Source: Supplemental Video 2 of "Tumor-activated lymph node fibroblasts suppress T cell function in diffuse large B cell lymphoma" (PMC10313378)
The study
The authors use patient samples, cocultures and a mouse model to study fibroblastic reticular cells (FRCs), the fibroblasts that form the lymph node scaffold, after exposure to DLBCL, and how they interact with T cells.

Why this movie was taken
It is one of a pair of 2D motility assays. Human CD3+ tumour-infiltrating lymphocytes (TILs) were placed on a monolayer of human FRCs previously conditioned by coculture with primary DLBCL B cells (3 days of direct contact in the paper's general protocol). The companion movie shows TILs on unconditioned FRCs. Single greyscale panel, apparently transmitted light, with no fluorescent markers visible. Imaging lasted 1 h; the frame interval is not given and no clock is printed. A white scale bar is at the top right, but its length is not stated. A red arrow was added by the authors; its target is not explained. The identification follows the caption number; the frames carry no text label.

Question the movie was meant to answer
How do TILs behave over time, in movement and shape, on a layer of DLBCL-conditioned FRCs?

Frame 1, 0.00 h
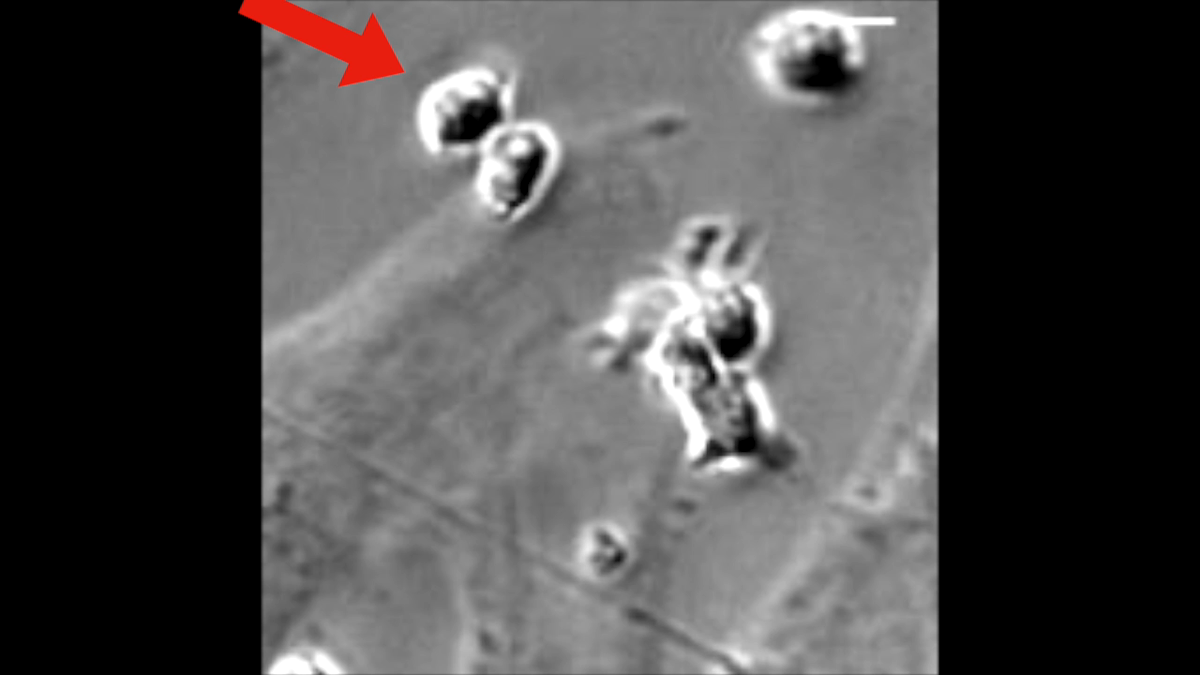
Fibroblastic reticular cells (FRCs) form the lymph node scaffold. In healthy nodes, they guide T cells along their surfaces with adhesion ligands such as ICAM-1 and chemokines such as CCL19 and CCL21. A crawling T cell polarises, with actin pushing out a leading edge while myosin II contracts the rear into a uropod, so its shape hints at its motility. Here the FRCs met DLBCL B cells beforehand, and the assay asks whether TILs still crawl over that altered surface, or instead stall, round up or cluster.

The FRCs lie flat and thin, their bodies showing as faint sheets crossed by fine lines, which could be cell borders, actin bundles or fibres lying on the layer. The lymphocytes on top are thicker and refract strongly. They are in mixed states: one sits alone and rounded, two compact cells touch beside the arrow, and several crowd into a cluster. The lower part of that cluster looks like one long body but is probably two overlapping cells, and thin, low-contrast extensions reach onto the FRC layer, probably lamellipodia or trailing processes, so some cells appear polarised or spread. A much smaller refractile body nearby may be a cell fragment or dying cell. Without markers, leftover B cells cannot be excluded, and one frame cannot separate crawling from anchored cells.

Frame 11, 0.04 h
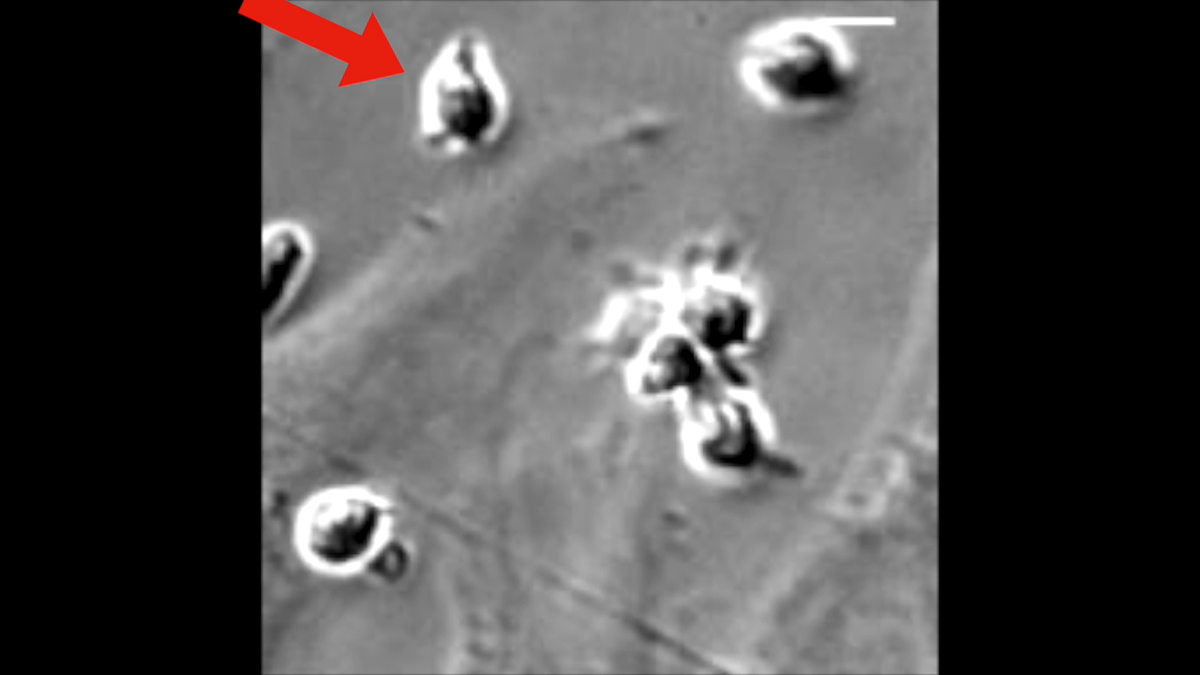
At least one TIL leaves quickly across the conditioned FRCs while its neighbours stay put, so this layer does not hold every cell. The partner of the arrowed cell breaks contact, tapers, and is probably the elongated cell now leaving the field, roughly three cell lengths away in just over two minutes. If lymphocytes are 8–10 µm across, that is near the 10–15 µm per minute reported for naive T cells crawling on the FRC network in nodes (PMC4755752), and the taper fits amoeboid crawling with weak, short-lived adhesion. Yet the free small body travels almost as far towards the same side in the same time, so medium flow may have carried or helped the cell.

The arrowed cell stays nearly in place yet changes from rounded to spindle to teardrop. Its cortex is active, but protrusion is not becoming travel, perhaps because it is tethered or lacks stable polarity. The isolated cell also barely moves.

The cluster holds together while its members reshape: its two lower cells are now distinct and compact, the lowest keeping a thin process on the FRCs. Another rounded lymphocyte has entered; the small body now beside it is probably the earlier fragment, drifted or captured.

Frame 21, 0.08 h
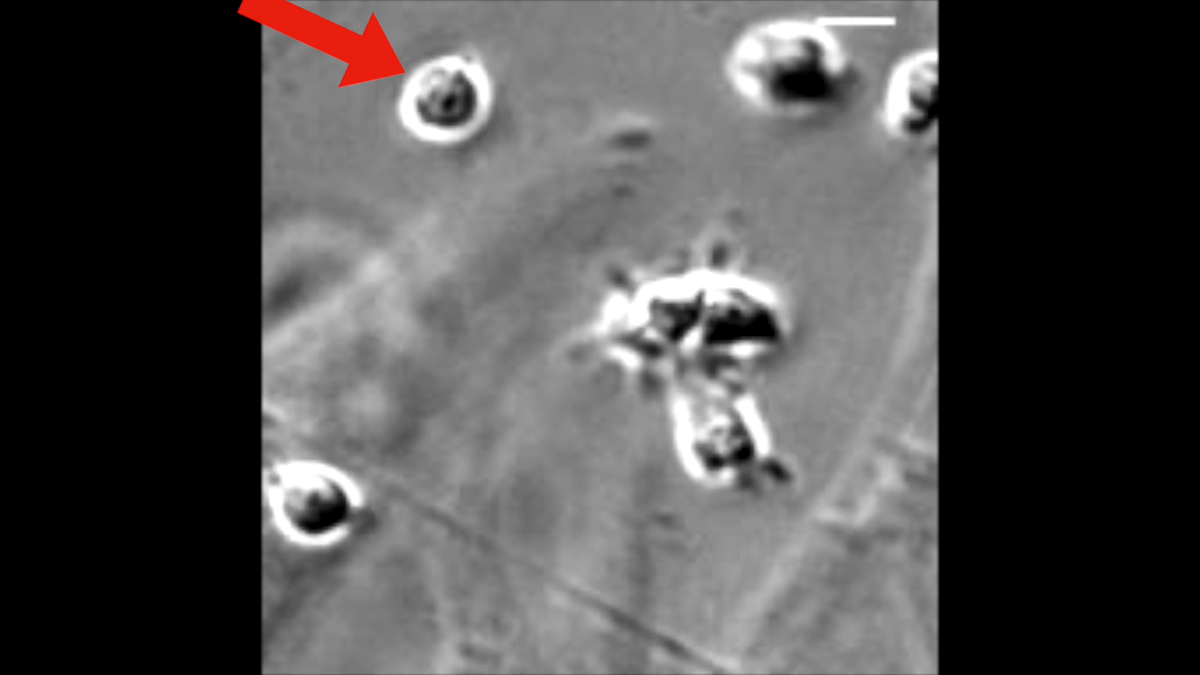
The TILs keep remodelling their cortex, but for most of them this still yields little travel. The arrowed cell retracts its teardrop tip to a small knob and then rounds up almost in place, so its earlier polarity was not sustained; probably contractility across the cortex now outweighs protrusion. The lymphocyte that entered last becomes a spindle with a point at each end, then draws in and shifts about half a cell width, with a small projection on its leading side. Opposing protrusions may compete until one side wins.

In the cluster, the middle cell moves up beside its neighbour while the lower cell stays linked by a narrow contact and shortens its process on the FRCs. Members can thus slide past one another without dispersing, which suggests that adhesion among the cells, or to the FRC beneath, holds them.

The elongated cell has left and another lymphocyte enters at the opposite side, so some traffic continues. The small body separated and disappeared, which makes drifting debris likelier than capture.

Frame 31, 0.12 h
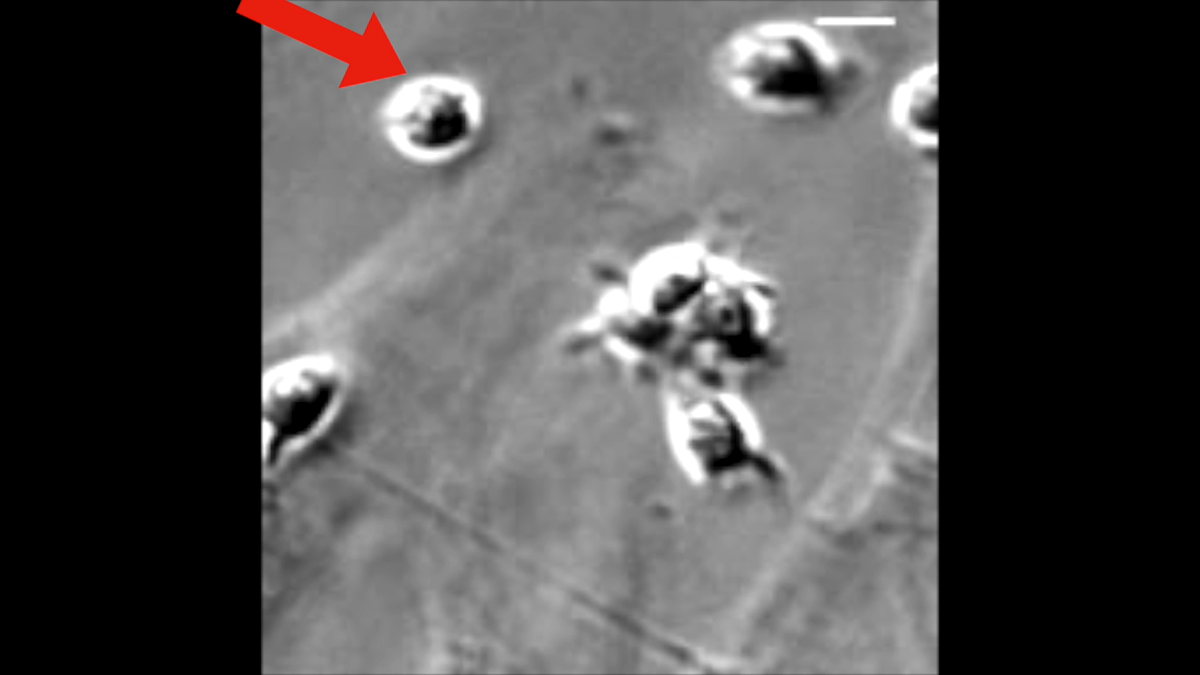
The conditioned FRC layer still supports polarised crawling, most clearly in the lymphocyte at the edge of the field. It backs partly out of view and puts up a ruffled projection. It then comes back about a cell length away, stretched along the projection's direction with a narrow tail behind. That order fits actin protrusion setting a new front before the rear contracts, assuming it is the same cell. It also crosses to the other side of the fine line on the FRC layer, so that line is no barrier.

The arrowed cell's rounding was a pause: it grows a small knob, then becomes oval and shifts about a quarter of a cell width. The shift is mostly across the knob's direction rather than towards it, so this projection did not act as a stable front.

In the cluster, the upper cells pile into a tighter mound, while the lower cell keeps its link and extends its process along the FRC, probably as an anchor. The isolated cell barely moves. A ring-like body appears and vanishes without crawling, so it was probably floating.

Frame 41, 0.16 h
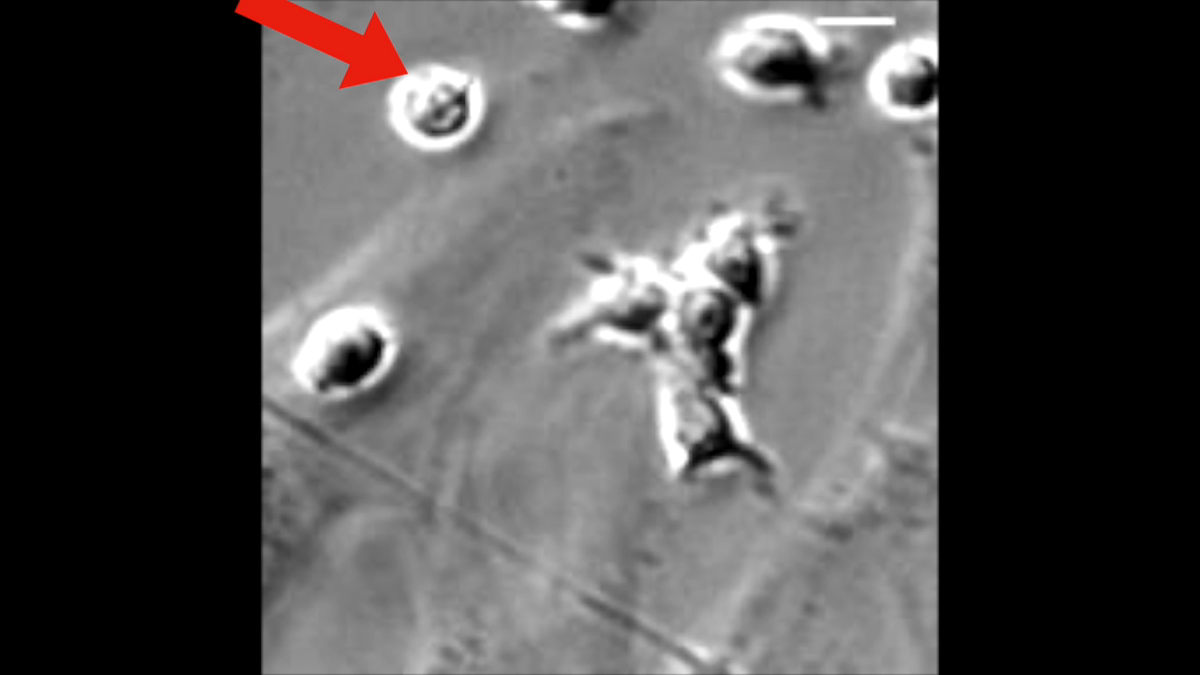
The clustered TILs pull outward in different directions while staying joined, so the tight mound was transient and the cluster now opens into a branched chain. One cell slides over and off the mound and ends as the upper cell, with a ruffled projection pointing away from its neighbours, probably an actin-rich front. It is probably the cell that climbed up beside its neighbour earlier; that neighbour, recognisable by a ring-like nuclear contour, hardly moves and is left as the middle cell. TILs in contact can thus change places. The side cell keeps its extensions on the FRC. The lower cell's link thickens, and its free end draws into two points with a concave edge between them, a shape expected of a cell contracting between adhesion sites. That supports anchoring, though whether the cells hold mainly each other or the FRC remains unclear.

The lymphocyte with the narrow tail loses it, rounds up and moves almost a cell length clear of the fine line, then slows to an oval. This fits rear retraction after protrusion, then a pause. The arrowed cell becomes rounder and barely moves, so its brief polarity again failed. The isolated cell also stays, with a small foot. Two lymphocytes move into view at the field edges, so traffic continues around the stalled cells.

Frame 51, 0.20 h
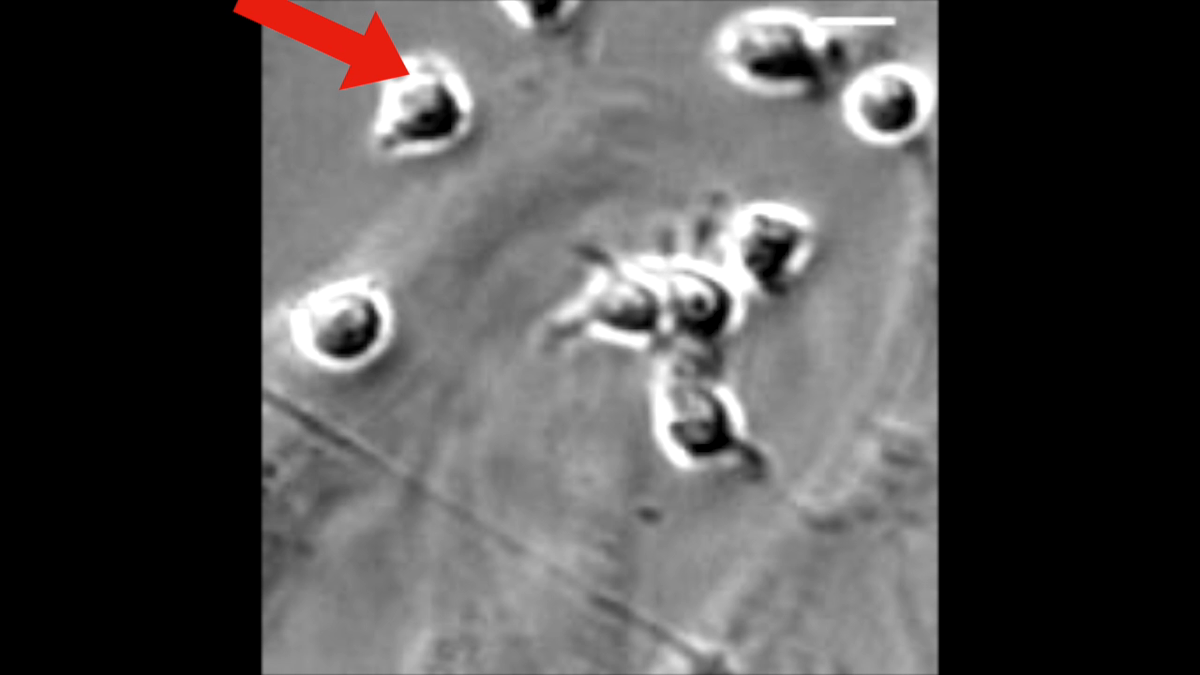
The upper TIL is pulling away from the cluster, as its earlier outward front suggested. It first spreads a thin, curved veil over the FRC on its outer sides, probably an actin-driven lamellipodium. It then draws in and shifts its body outward by about half a cell width, a protrude-then-contract step. A narrow bridge still ties it to the middle cell, and fine processes lie on the FRC behind the pair, probably retraction fibres or feet still attached.

The rest of the chain reshapes without separating. The middle cell presses against the side cell, while its link to the lower cell flattens to a fainter, ruffled strip that still spans the gap. The lower cell loses one of its two points and rounds up on the remaining one, as expected if one adhesion site released, so the anchoring looks reversible.

The arrowed cell grows a pointed corner but shifts only slightly, another polarity attempt with little travel. The isolated cell stays with its foot, whereas the lymphocyte entering beside it moves about a third of a cell width while round, so it may be drifting rather than crawling.

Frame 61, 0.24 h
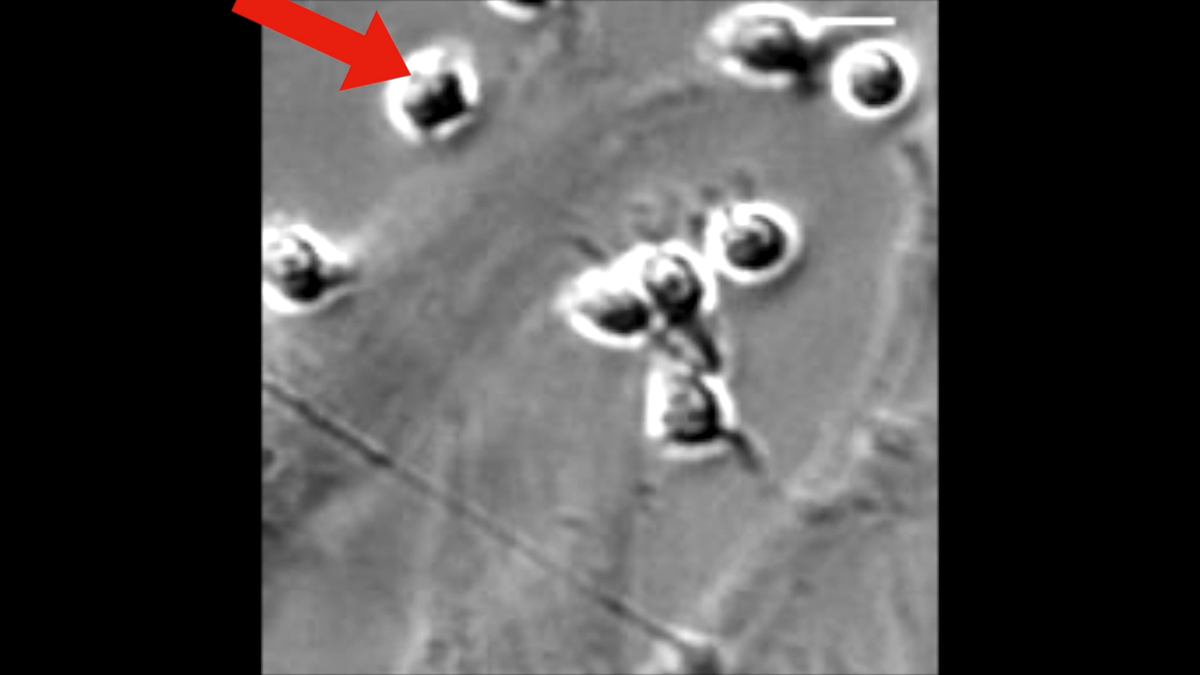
The edge lymphocyte ends its pause and crawls again, so rounding on the conditioned FRCs is reversible. A small projection appears on its outer side first; the body then follows by roughly two-thirds of a cell width relative to the FRC lines and leaves a tapered tail. That order again fits an actin-rich front followed by rear contraction.

The upper TIL's escape from the cluster stalls. It withdraws its veil and rounds up, with little net shift and still touching or nearly touching the middle cell. The side cell shortens its extensions and becomes more compact. The middle cell slides against it, while the strip joining it to the lower cell condenses into a distinct, straight process, probably under tension. The lower cell keeps its process on the FRC.

The arrowed cell retracts its corner, grows a knob on the opposite side and shifts about a quarter of a cell width that way, so its polarity can flip. The round lymphocyte nears the isolated cell's foot without visibly polarising, leaving drift possible.

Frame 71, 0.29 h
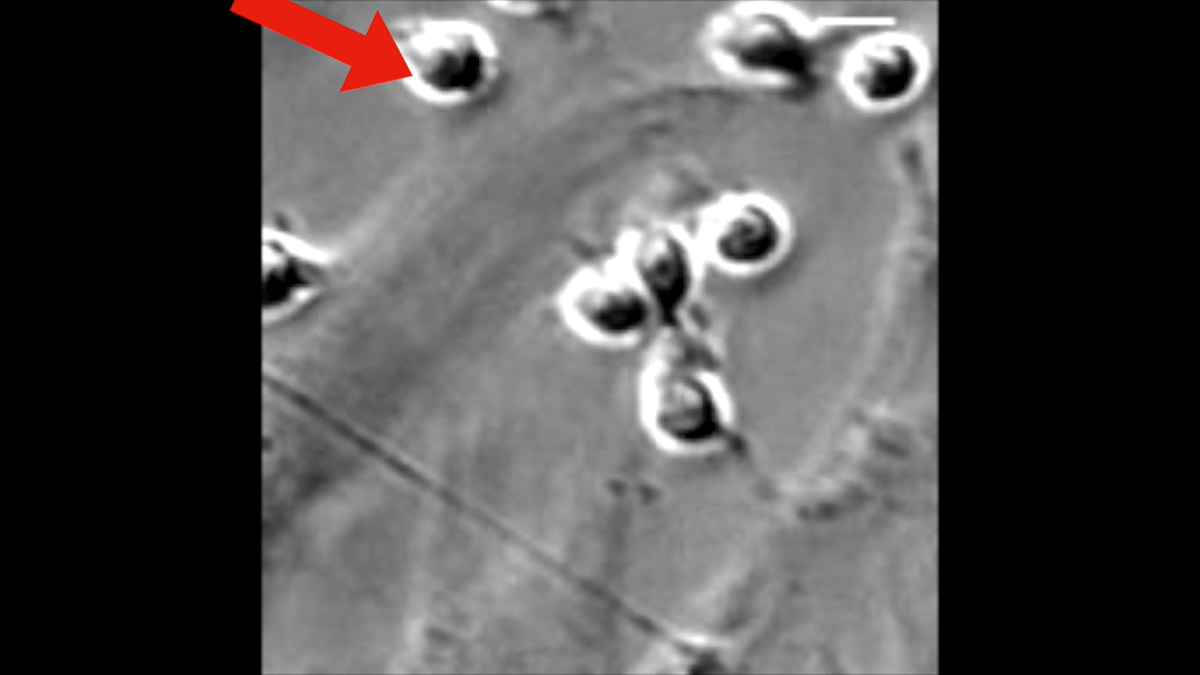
The arrowed TIL finally turns a polarity attempt into a clear step. It advances about two-fifths of a cell width relative to the FRC layer, towards the side where its knob had formed. Its squarish body first becomes a broad front with a tapered rear, then rounds as the rear is drawn in, as expected when myosin-driven contraction follows protrusion. It is therefore not permanently anchored, though its progress is slow and intermittent.

In the cluster, the lower cell loses its squared outline and pushes a rounded bulge along the link, which then subsides. The middle cell becomes teardrop-shaped, its narrow end still tied to that link, so contact persists while the cells pull and reshape. A faint veil spreads over the FRC beside the middle and upper cells, probably a lamellipodium, but neither escapes.

The edge lymphocyte absorbs its tail, then moves farther outward with a new tapered rear. The round lymphocyte comes close to the isolated cell's foot and backs slightly away, so this first approach does not become a contact.

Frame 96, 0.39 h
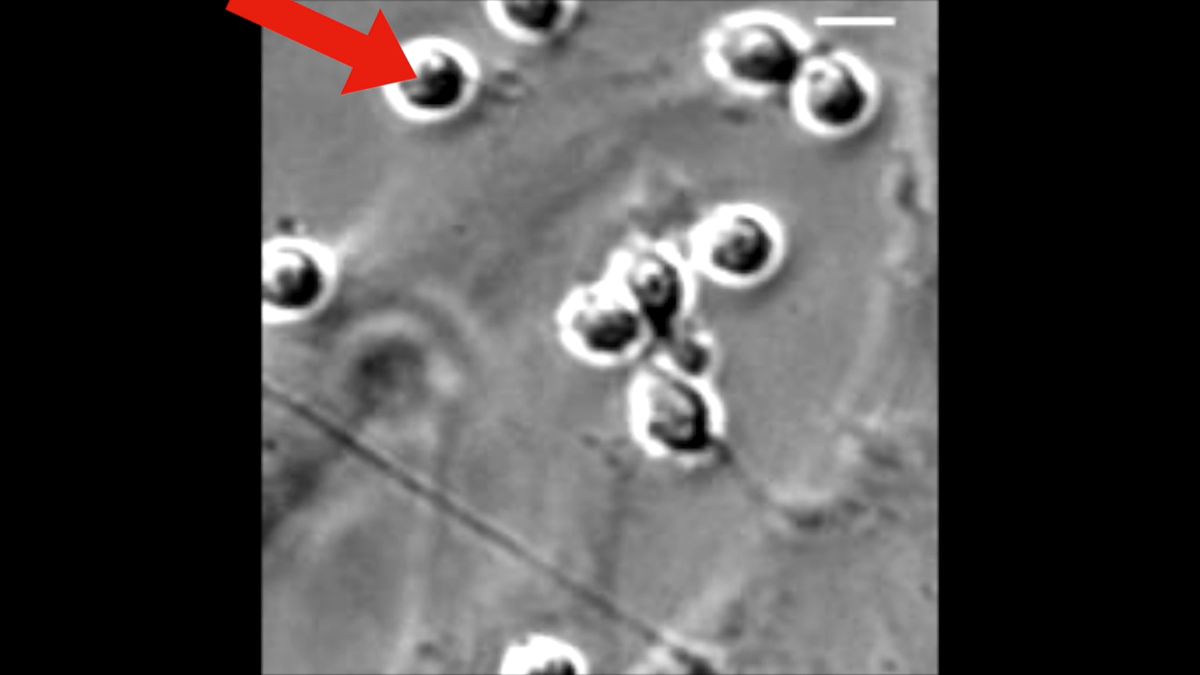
The clustered TILs stay coupled and put their activity into local protrusions. The link between the middle and lower cells ruffles into a folded patch, then becomes a short rod and finally a rounded knob lying between the middle cell's narrow end and the lower cell. It could be a reshaped uropod, a ruffle or a bleb pushed out by contraction, and which cell owns it is unclear. The lower cell keeps its process on the FRC, while the upper cell stays round and makes little headway.

The round lymphocyte returns and advances about half a cell width until it meets the isolated cell's narrowed end. A small bump on its late outline hints at active movement, though whether the two adhere is unknown.

The edge lymphocyte reverses, its body moving back toward its pointed end before rounding, so that point may have been a tether or a new front. The arrowed cell briefly elongates, then rounds with little net travel, and a faint, low-contrast foot comes to lie beside it on the FRC. A ruffled lymphocyte enters and shifts about a cell width, so motility remains uneven on the conditioned FRCs.

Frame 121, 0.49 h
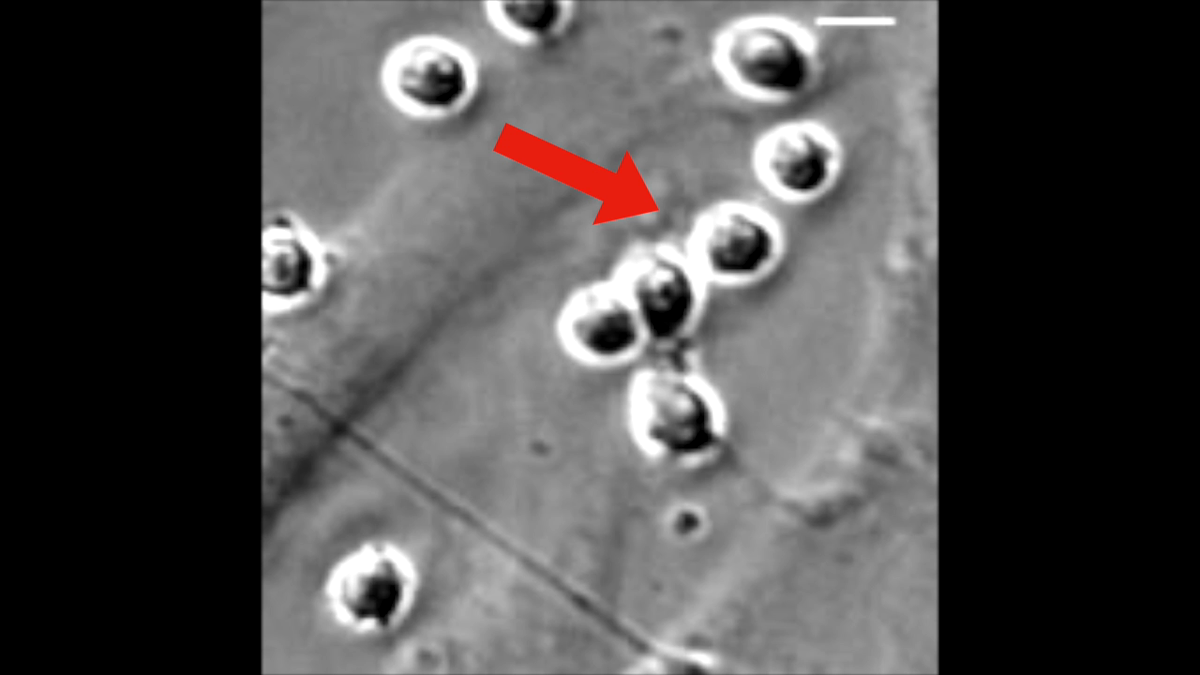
Some TILs on the conditioned FRCs again stay put while others travel freely. The round lymphocyte keeps touching the isolated cell for about five minutes while sliding around it, then slips off; overall it travels nearly a cell width until it lies close to the cluster's upper cell. That contact was therefore temporary, and the isolated cell stayed behind. The ruffled lymphocyte covers more than two cell widths, then slows almost to a stop. It stays roundish with small projections, so weak-adhesion crawling is likely, but rolling or drift remains possible.

The cluster holds. The knob between the middle and lower cells folds back onto the lower cell's near side before shrinking to a short beaded bridge, so it may have been the lower cell's ruffle or a shared contact. The middle cell draws in its narrow end and becomes more oval, probably by contraction, while the veil beside it, near the authors' relocated arrow, shrinks without carrying any cell forward. The previously arrowed cell withdraws the faint foot beside it and stays put, so this extension brought no travel. The edge lymphocyte grows only a small point.

